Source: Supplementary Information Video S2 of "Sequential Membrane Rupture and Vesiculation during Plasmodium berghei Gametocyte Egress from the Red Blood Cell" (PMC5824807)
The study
The authors film gametocytes, the sexual blood stages of a rodent malaria parasite, after activation under conditions like those in the mosquito. A gametocyte lies inside a mouse red blood cell, enclosed by two membranes: the parasitophorous vacuole membrane and, outside it, the red blood cell membrane. The study asks how the parasite gets out.

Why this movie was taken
It is one of several example high-speed recordings of single female gametocytes; others show males. Infected mouse blood was diluted in activation medium containing xanthurenic acid, and observation began about 2 min later. Live, label-free differential interference contrast, 100x objective; single grey panel with black side bars. No marker is used, so grey levels do not report any particular protein or membrane. The exact parasite strain is not stated for this movie. No clock, scale bar or cell labels are visible in the frames supplied; frame interval and playback speed are not known.

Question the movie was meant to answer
What happens to the gametocyte, its host cell and the surrounding membranes after activation, and in what order?

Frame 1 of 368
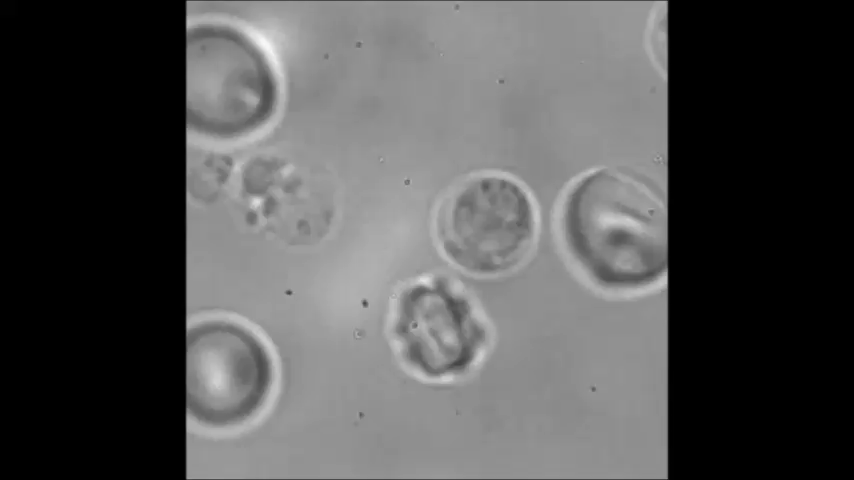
The system is a female *Plasmodium berghei* gametocyte nested inside a mouse red cell, probably the round, granular cell near the centre. The parasite fills almost the whole host, leaving a thin crescent of red cell on one side. Its mottled interior and dark grains fit a mature gametocyte packed with organelles and haemozoin, the crystalline residue of digested haemoglobin, whereas the neighbouring red cells have smooth interiors.

From other work, xanthurenic acid together with cooling raises cGMP, which activates protein kinase G and releases calcium. Secretory vesicles, including osmiophilic bodies, then discharge, and the vacuole membrane usually breaks before the red cell membrane. The female does not replicate its DNA or build flagella as the male does, but it must shed both membranes to be fertilised. The film tests how and in what order these barriers fail.

Activation has presumably begun, but egress has not: the host outline is closed and smooth, and the parasite lies inside it. The two membranes cannot be told apart where they press together, so an intact vacuole is likely but unproven. The host is paler than its neighbours, perhaps because the parasite has consumed or displaced its haemoglobin. The scalloped cell touching it appears to be a crenated red cell, a useful bystander.

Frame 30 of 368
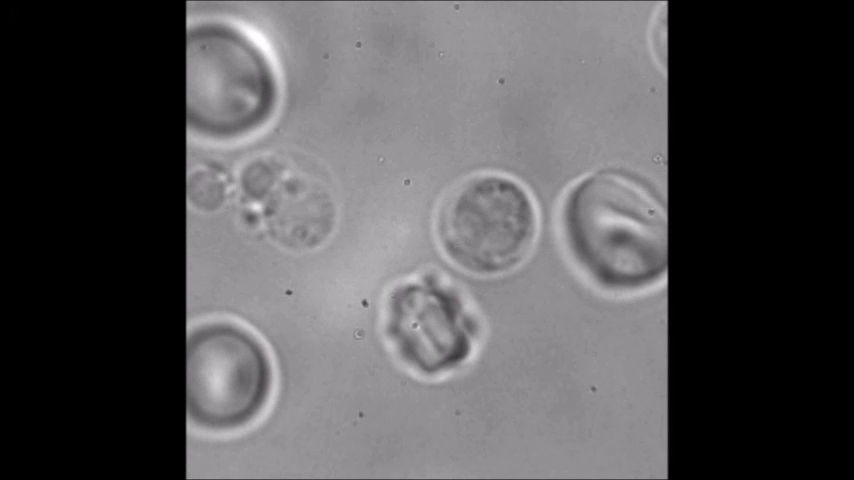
The gametocyte is still held behind a closed host membrane, so any signalling or vesicle discharge under way has not visibly opened a barrier. The red cell outline stays round and unbroken, and the crescent of host cytoplasm beside the parasite keeps about the same width. A vacuole that had burst or swollen would probably have redrawn that inner boundary, although a small pore could go unseen without a marker.

Inside the parasite, the dark grains, probably haemozoin, change position slightly beneath its upper margin. That fits Brownian jostling in a fluid cytoplasm, and much of the changed mottling comes from varying image compression, so it is not evidence of activation.

The crenated cell drifts slightly away, so its contact was incidental. The earlier contrast with smooth neighbours overlooked a pale, granular cluster to the left, where a faint outline surrounds a rounded body; this may be another infected cell whose host has lost its haemoglobin, but its history is unknown.

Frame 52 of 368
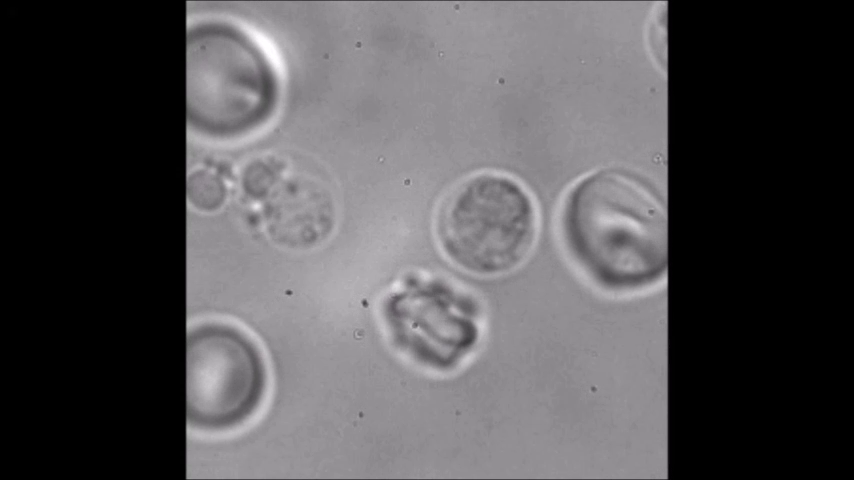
The gametocyte is still enclosed and neither membrane barrier has visibly failed. Its host keeps a round, unbroken outline, and the crescent of red cell cytoplasm stays on the same side at the same width, so the parasite has neither swollen nor turned inside its host. Signalling and vesicle traffic after activation could be well advanced without changing these outlines, so this stillness doesn't show that the parasite is inactive.

The crenated neighbour makes the largest movement. Its long central folds turn gradually while its spiky margin stays much the same, so it is probably tumbling in the medium rather than remodelling its membrane. The gametocyte doesn't turn with it, which again argues against any mechanical link.

In the pale, granular cell to the left, inclusions shift within a rounded body whose edge stays in place. This probably reflects thermal motion in a fluid interior, and the faint outline around the body persists.

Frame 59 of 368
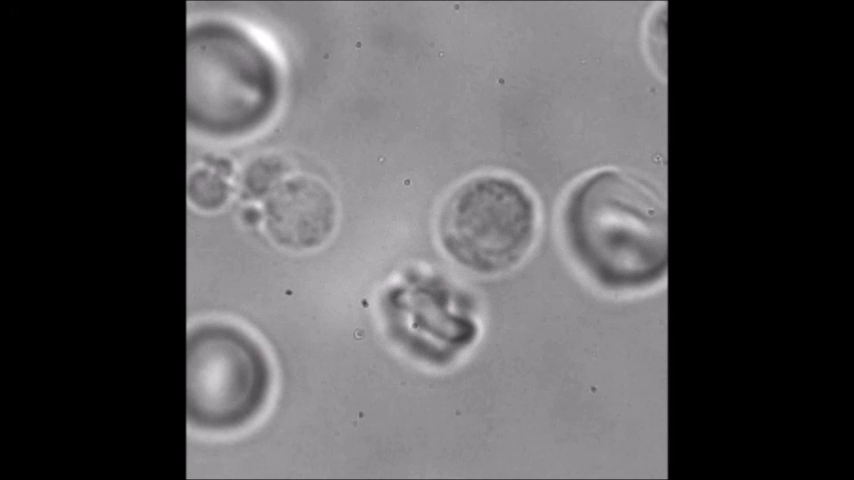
The gametocyte remains enclosed, with no visible rupture of either barrier. Its host keeps the same size and a closed, round outline, so neither swelling nor collapse of the red cell is under way. The parasite's mottling is redrawn, with a rounder-looking upper part and a granular zone toward the lower margin beside the crescent. That could hint at the parasite rounding up or its vacuole loosening, but the edges of several unrelated cells change together, so a small focus shift is the likelier cause. The state of the vacuole membrane therefore stays unresolved.

The same refocusing reveals more of the pale cell to the left: its granular body now shows a distinct, continuous rim, with the fainter outline still arching beyond it. This supports a membrane-bound body inside or against a nearly empty host remnant, though whether it is a parasite is still a guess. The crenated cell keeps its spiky margin and probably continues to tilt slowly.

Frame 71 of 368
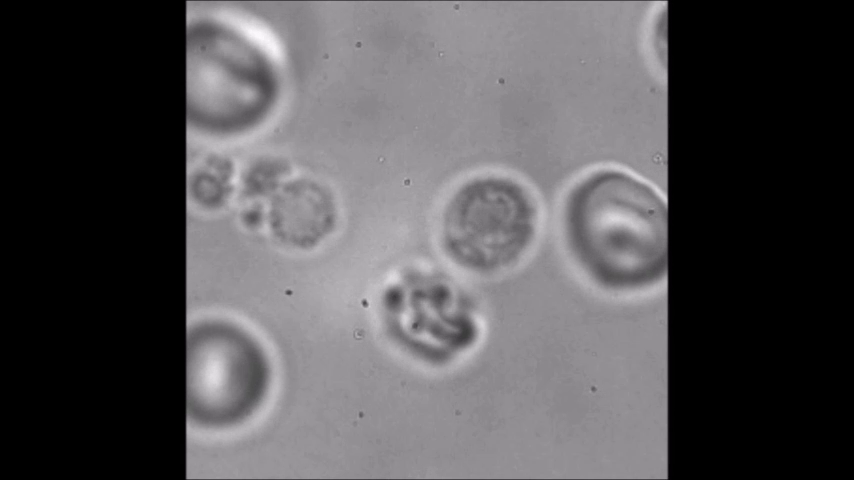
The gametocyte is still enclosed, and neither barrier has visibly opened: the host outline remains round, closed and unchanged in size. The pale crescent beside the parasite is harder to see, but the parasite probably hasn't expanded into it. Focus drifts steadily through this interval, also blurring the rim of the pale cell to the left and erasing an inner ring in an uninfected red cell, so the vacuole's state can't be judged from that boundary.

The new optical plane shows a smoother, rounded region inside the parasite, bordered by dark grains. This may be the nucleus or another organelle-poor zone with haemozoin and vesicles around it, but without a marker that is a guess. It weakens the earlier hint that the parasite was rounding up, since depth alone could redraw the mottling.

The crenated cell shows different knobs and folds while keeping its general outline, which fits refocusing and perhaps slow tilting rather than membrane remodelling.

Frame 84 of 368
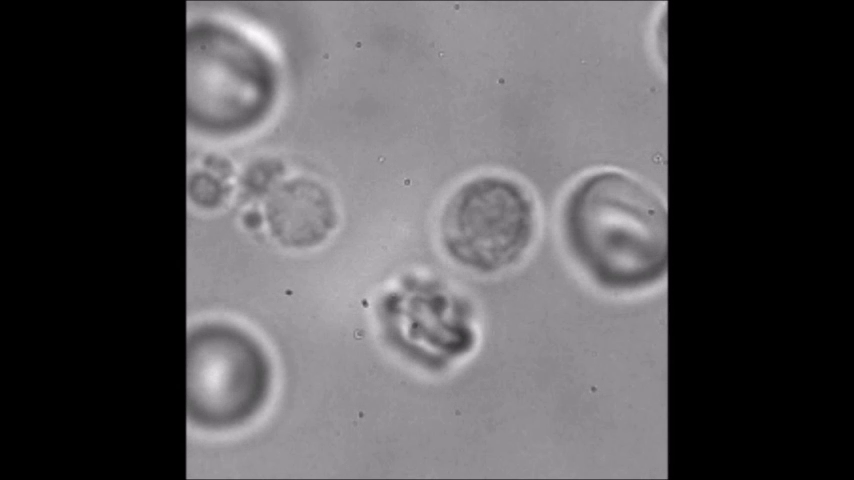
The gametocyte is still enclosed, with no visible failure of either barrier. Its host outline stays round, closed and the same size, and the pale crescent of red cell cytoplasm is clear again along one side of the parasite. The crescent's earlier fading was therefore optical: the parasite had not expanded to fill its host. A vacuole that had burst widely would probably have altered this boundary, but a small pore or early vesicle discharge could still be hidden.

Focus drifts to another depth and then returns abruptly, offering a rough optical section through the parasite. Dark specks appear scattered across its middle and disappear on return, so they lie at a different depth; haemozoin grains are the likeliest identity, though vesicles are possible. The smooth central zone is now finely mottled, which leaves its identification as a nucleus weak.

The crenated cell and pale cluster sharpen at the same moment, so their changed texture is not remodelling.

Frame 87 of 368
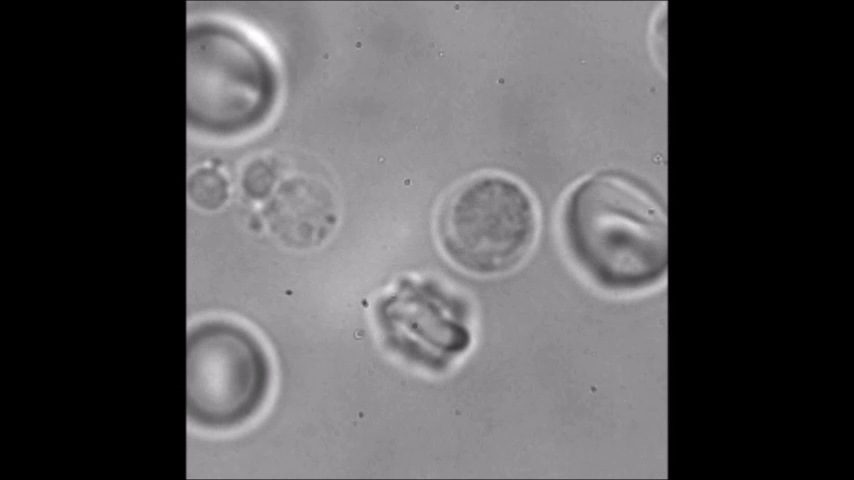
The gametocyte is still enclosed, and neither barrier has visibly opened: its host remains round, closed and essentially the same size. The parasite's margin now stands apart from the host membrane along the crescent, with a pale line bordering it. This line could be the vacuolar space widening, but it appears in a single step as every cell in view refocuses, so diffraction at the parasite's edge is the likelier cause. Whether the vacuole membrane is intact remains unknown.

At this depth, the pale cell to the left shows a few dark grains near the edge of its granular body, and a thin outline arches well beyond that body. The grains may be haemozoin, which would strengthen the case for a parasite inside a haemoglobin-depleted host ghost. They come into view with the focus change, however, so they don't show that this cell is lysing now. The smaller bodies beside it could be platelets or cell fragments.

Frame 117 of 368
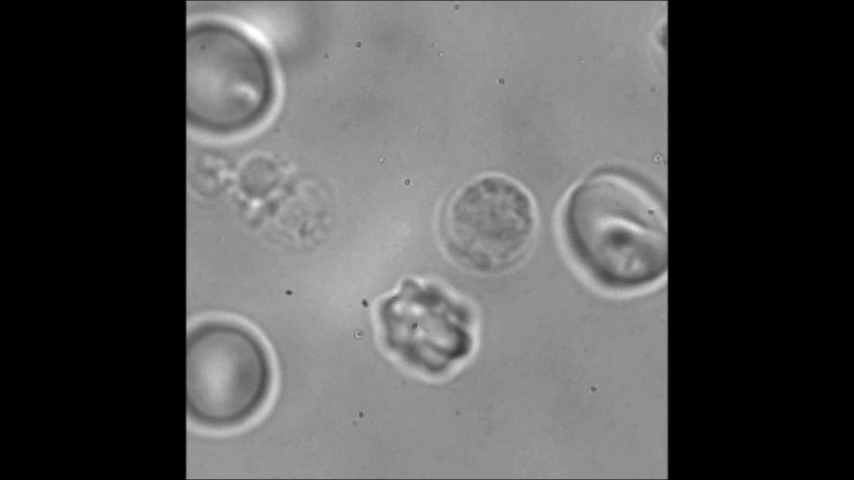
The gametocyte is still enclosed, and neither barrier has visibly failed. Focus swings away, returns close to its starting depth and swings away again. At the matching depth, the host is the same size, and the parasite keeps its margin, the crescent beside it and the granular zone near its lower edge. The line bordering the parasite fades and returns with focus, which favours an optical edge over a widening vacuolar space. The fainter, wider-looking crescent now belongs to the other focal state, so it isn't evidence of lysis. A small pore or vesicle discharge could still be hidden.

In the pale cell, the granular body's rim also disappears and returns, so the body hasn't broken up. Its dark inclusions come back in somewhat different positions, probably because they jostle in a fluid interior.

The crenated cell's folds return nearly unchanged and its orientation barely alters, so the tumbling seen earlier has largely stopped.

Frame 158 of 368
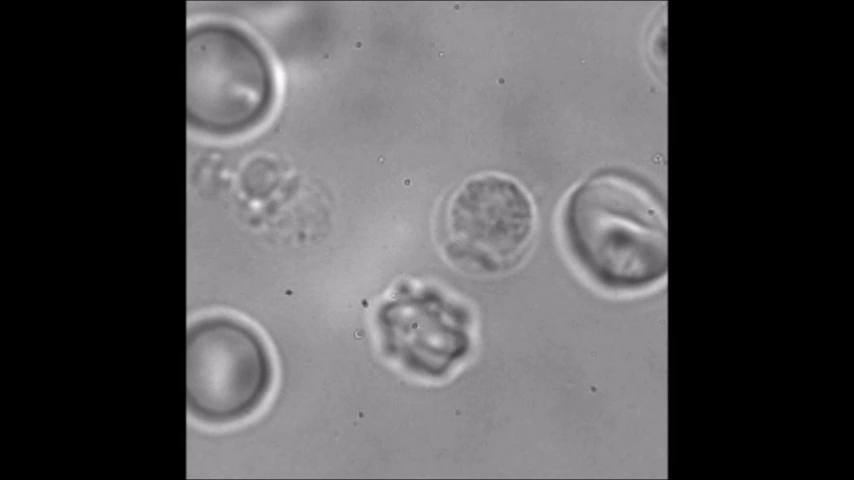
The gametocyte is still inside a closed host, but its surroundings are starting to rearrange. Focus swings away and then settles; after that, over roughly the last ten frames, a dark, lobed band along the parasite's lower margin becomes progressively more distinct. A pale line now sets it off from a rounder main body. The lobe also appears at a different focus, and it sharpens while the bystander cells hold steady, so it is probably a real structure, and my earlier attribution of this region to focus alone was too dismissive.

The band could be parasite cytoplasm beside an indentation, or vacuolar membrane and contents separating as the parasite rounds up. The latter would fit early loosening of the vacuole, but no tear or released vesicle is visible.

In the same last frames the parasite begins to shift away from the band, and the host outline loses about a fifth of its contrast. The host membrane may therefore be starting to leak together with this separation, rather than after it. The outline is still unbroken and only about 2-3% wider than before, which argues against wide opening or great swelling. In the pale cell, inclusions jostle and the rim fades without clear breakup.

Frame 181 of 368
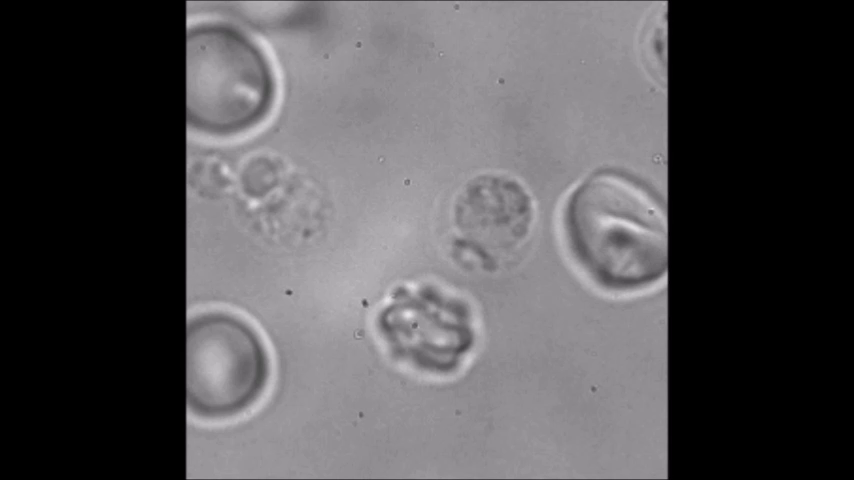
The gametocyte is now a rounder body inside its host, and the band along its lower margin is separating from it. The band's rounded lobe persists, then opens into a narrow, curled loop with a pale centre and a clear gap on the parasite side. That sequence favours folded membrane over a mere indentation of parasite cytoplasm, so my guess is that the vacuole membrane has torn and is curling up or starting to form vesicles. Trapped host cytoplasm or a lobe of the parasite itself remains possible, and no tear edge or free vesicle is visible.

The host is probably losing haemoglobin at the same time. Its outline fades steadily through the interval, by well over half, while neighbouring red cells keep the same focus and edge strength, so a whole-field focus shift does not explain it. The outline still encircles parasite and loop and widens by only 1-2%, so leakage through small openings fits better than a burst. This puts separation at the parasite surface before wide opening of the red cell, but not clearly before the red cell becomes permeable.

The parasite shifts further from the loop, until its far margin meets the position the host outline first held. The crenated cell turns slightly and the pale cell's inclusions keep jostling.

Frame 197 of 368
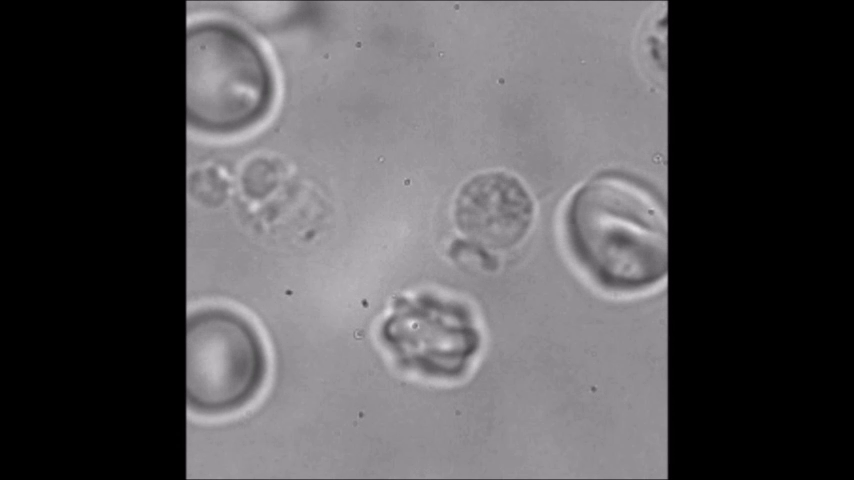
The gametocyte has settled as a nearly perfect sphere beside the curled structure, so whatever rearranged around it has held rather than reversed. The parasite's margin becomes a crisp circle, and the loop persists throughout, ending as an arched band with thick ends around a pale hollow. That persistence makes a passing focus effect unlikely and fits collapsed or curled vacuole membrane, though a lobe of parasite or host material remains possible. No fragment has visibly come free.

The host outline stays very faint around both bodies while neighbouring red cells keep strong edges. This modestly strengthens the case that the host has lost haemoglobin and become a ghost, but it was pale from the start and I see no tear. A faint thread-like line appears beside the parasite, toward the neighbouring red cell; it may be loose host membrane, but that is a guess.

The crenated cell drifts slightly away with its folds shifting, a bystander's motion.

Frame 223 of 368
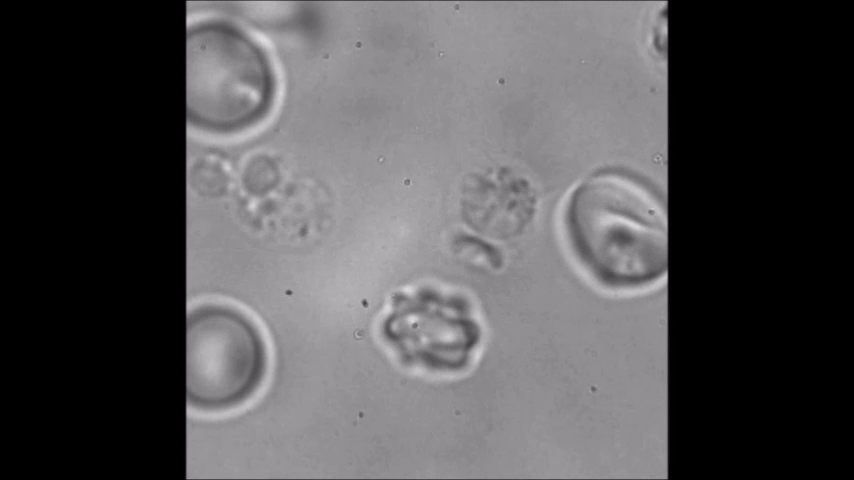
The gametocyte stays rounded up in what is probably a ghosted host, and it is edging away from the curled body, toward the far side of the host. It shifts by a little under a tenth of its own diameter while the curled body stays where it was, so its far margin now projects slightly beyond the circle the host outline first occupied. Either the slack host membrane is bulging with it or the parasite is beginning to press out through it; the two cannot be told apart where parasite and membrane touch.

The curled body persists and slowly changes shape: its two thick ends merge into a smoother, more continuous arched band, with the pale hollow still on the side away from the parasite. A flexible sheet of vacuole membrane relaxing or curling could do this, but a slow tilt could too, and trapped host material remains possible. No vesicles bud off.

Inside the parasite, dark grains, probably including haemozoin, rearrange repeatedly, as expected in a fluid cytoplasm. The parasite's rim fades in the last frames as bystander cells flicker too, so this is a brief focus jitter rather than damage. The host outline is barely traceable but still arches on both sides of parasite and band, which fits haemoglobin loss with the membrane still in place.

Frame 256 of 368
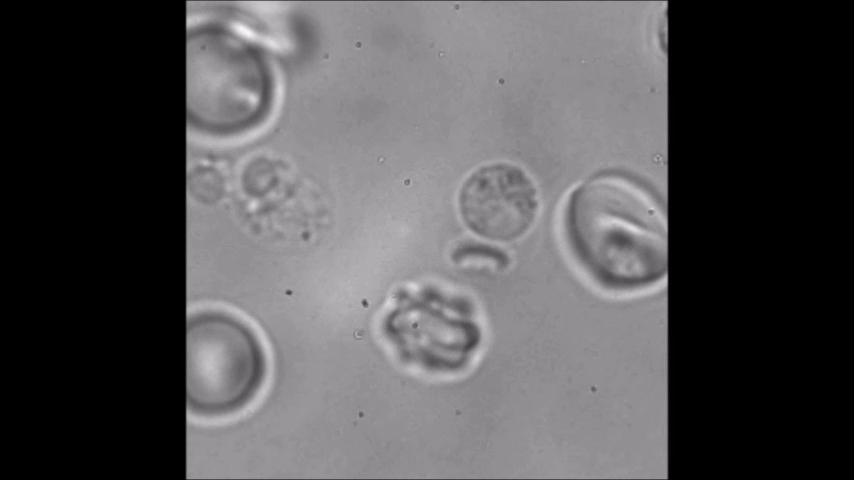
The gametocyte remains a compact sphere and keeps edging out of its host's original space, while the curled body beside it rounds into a smooth cup. The parasite now projects about a tenth of its diameter beyond the circle the host first occupied. Its rim is crisp again as soon as a brief, field-wide focus jitter ends. Its dark grains keep rearranging beneath that rim, as expected in a fluid cytoplasm.

The curled body turns by roughly 10-15 degrees almost on the spot, its hollow still facing away from the parasite and its ends becoming blunt and even. It turns while the parasite moves only slightly, so the two are probably only loosely connected. The cup could be vacuole membrane that has folded or resealed, but its strong contrast suggests more than a single bare sheet, perhaps stacked membrane or trapped host cytoplasm. This weakens my simpler picture of a curling sheet.

Faint arcs of host outline persist on both sides, still close to their original position and about 7-8% further apart than at the start. The host membrane therefore seems to have relaxed or stretched a little rather than moved away with the parasite. Fragmentation and a host opening are not visible.

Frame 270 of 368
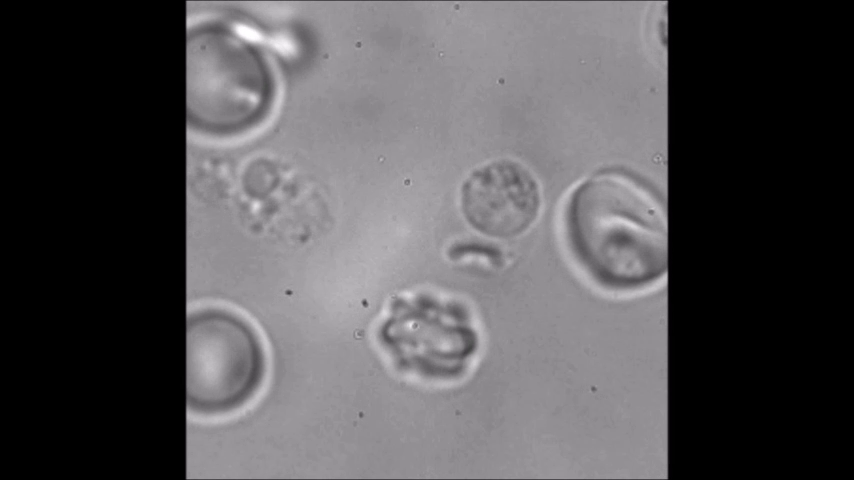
The gametocyte is slowly drawing away from the cup, still as a rounded sphere. The gap between them widens a little because the parasite shifts outward by a few percent of its diameter; the cup stays in place, turning slightly as its two ends become less alike. This supports a loose connection or none.

Late in the interval, a tiny granular speck appears beside the cup's end nearest the uninfected red cell. It could be a vesicle shed from vacuole membrane, or host debris brought into focus; I don't see it pinch off, so vesiculation is only a guess.

A very faint arc runs from the parasite's flank around that end of the cup, and a fainter one marks the opposite side. These are probably the red cell membrane after haemoglobin loss, still holding the cup and the near side of the parasite. The arcs stay near the host's original position although the parasite now reaches well past it, so the parasite is either stretching the ghost on its far side or already partly through it; I can't see a tear. The parasite's dark grains keep shuffling, while the crenated bystander drifts slightly away.

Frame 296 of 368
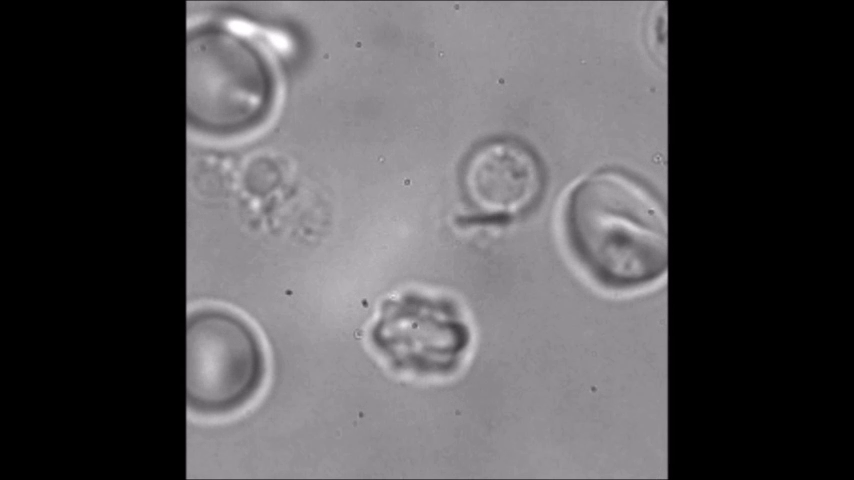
The gametocyte is now probably emerging from its host ghost. It moves steadily away from the cup and the crenated cell by about 30% of its own diameter, until roughly half of it lies beyond the circle the host originally filled. For the first half of the interval the cup and the faint side arcs of the host stay behind, and the crenated cell hardly moves, so this is not a whole ghost or the medium carrying everything along. The side arcs then draw inward and are lost by about frame 292, as expected if the emptied red cell membrane collapses once the parasite is through it. A ghost stretched thinly over the leading side can't be excluded, because I see no opening.

The parasite keeps its spherical form. Its rim fades and then returns as a bright ring with a dark surround, while neighbouring red cells keep their edges, so it has changed depth rather than swollen or lost its membrane.

The cup follows only later, as the arcs collapse; it tilts, looks uneven and beaded, and ends as a thin, straight bar against the parasite. This delayed following suggests a slack tether or collapsing ghost membrane between them, so my earlier reading of little or no connection now looks too strong. A flattened cup turning edge-on seems simpler than a collapsing one. Faint granular material lies beside the bar. It may be membrane vesiculating, but I see no budding.

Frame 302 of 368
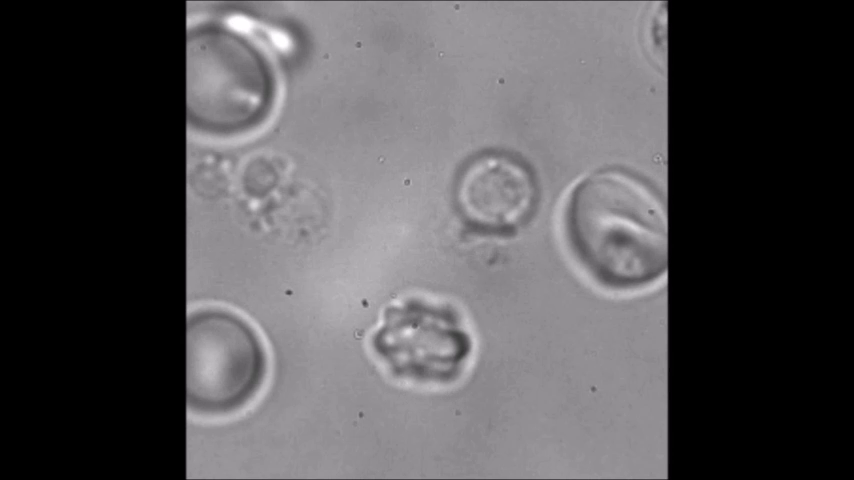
The gametocyte slides partway back toward the curled body's earlier position and the crenated cell, but most of it still lies beyond or at the edge of its host's original outline. The return undoes less than half of its outward move. The crenated cell shifts the same way over about a third of the distance, so slow fluid movement contributes; recoil of a membrane tether, or simple settling at a new depth, could supply the rest. Nothing shows the parasite propelling itself. It keeps its spherical form and bright rim, and its inner grains keep shuffling.

The bar-shaped body moves with the parasite, pressed closer beneath it, and keeps the same length while losing some contrast. This supports flattened or edge-on membrane, perhaps with trapped host material, still held near the parasite; it does not look like a structure breaking up.

The granular material beyond the bar travels the same way, becomes more distinct as dark specks, and the gap between it and the bar widens. It could be vesiculated vacuole or red cell membrane, loosely tethered to the parasite. A depth change could also sharpen it, and I see no budding. The host outline can no longer be traced around any of these bodies.

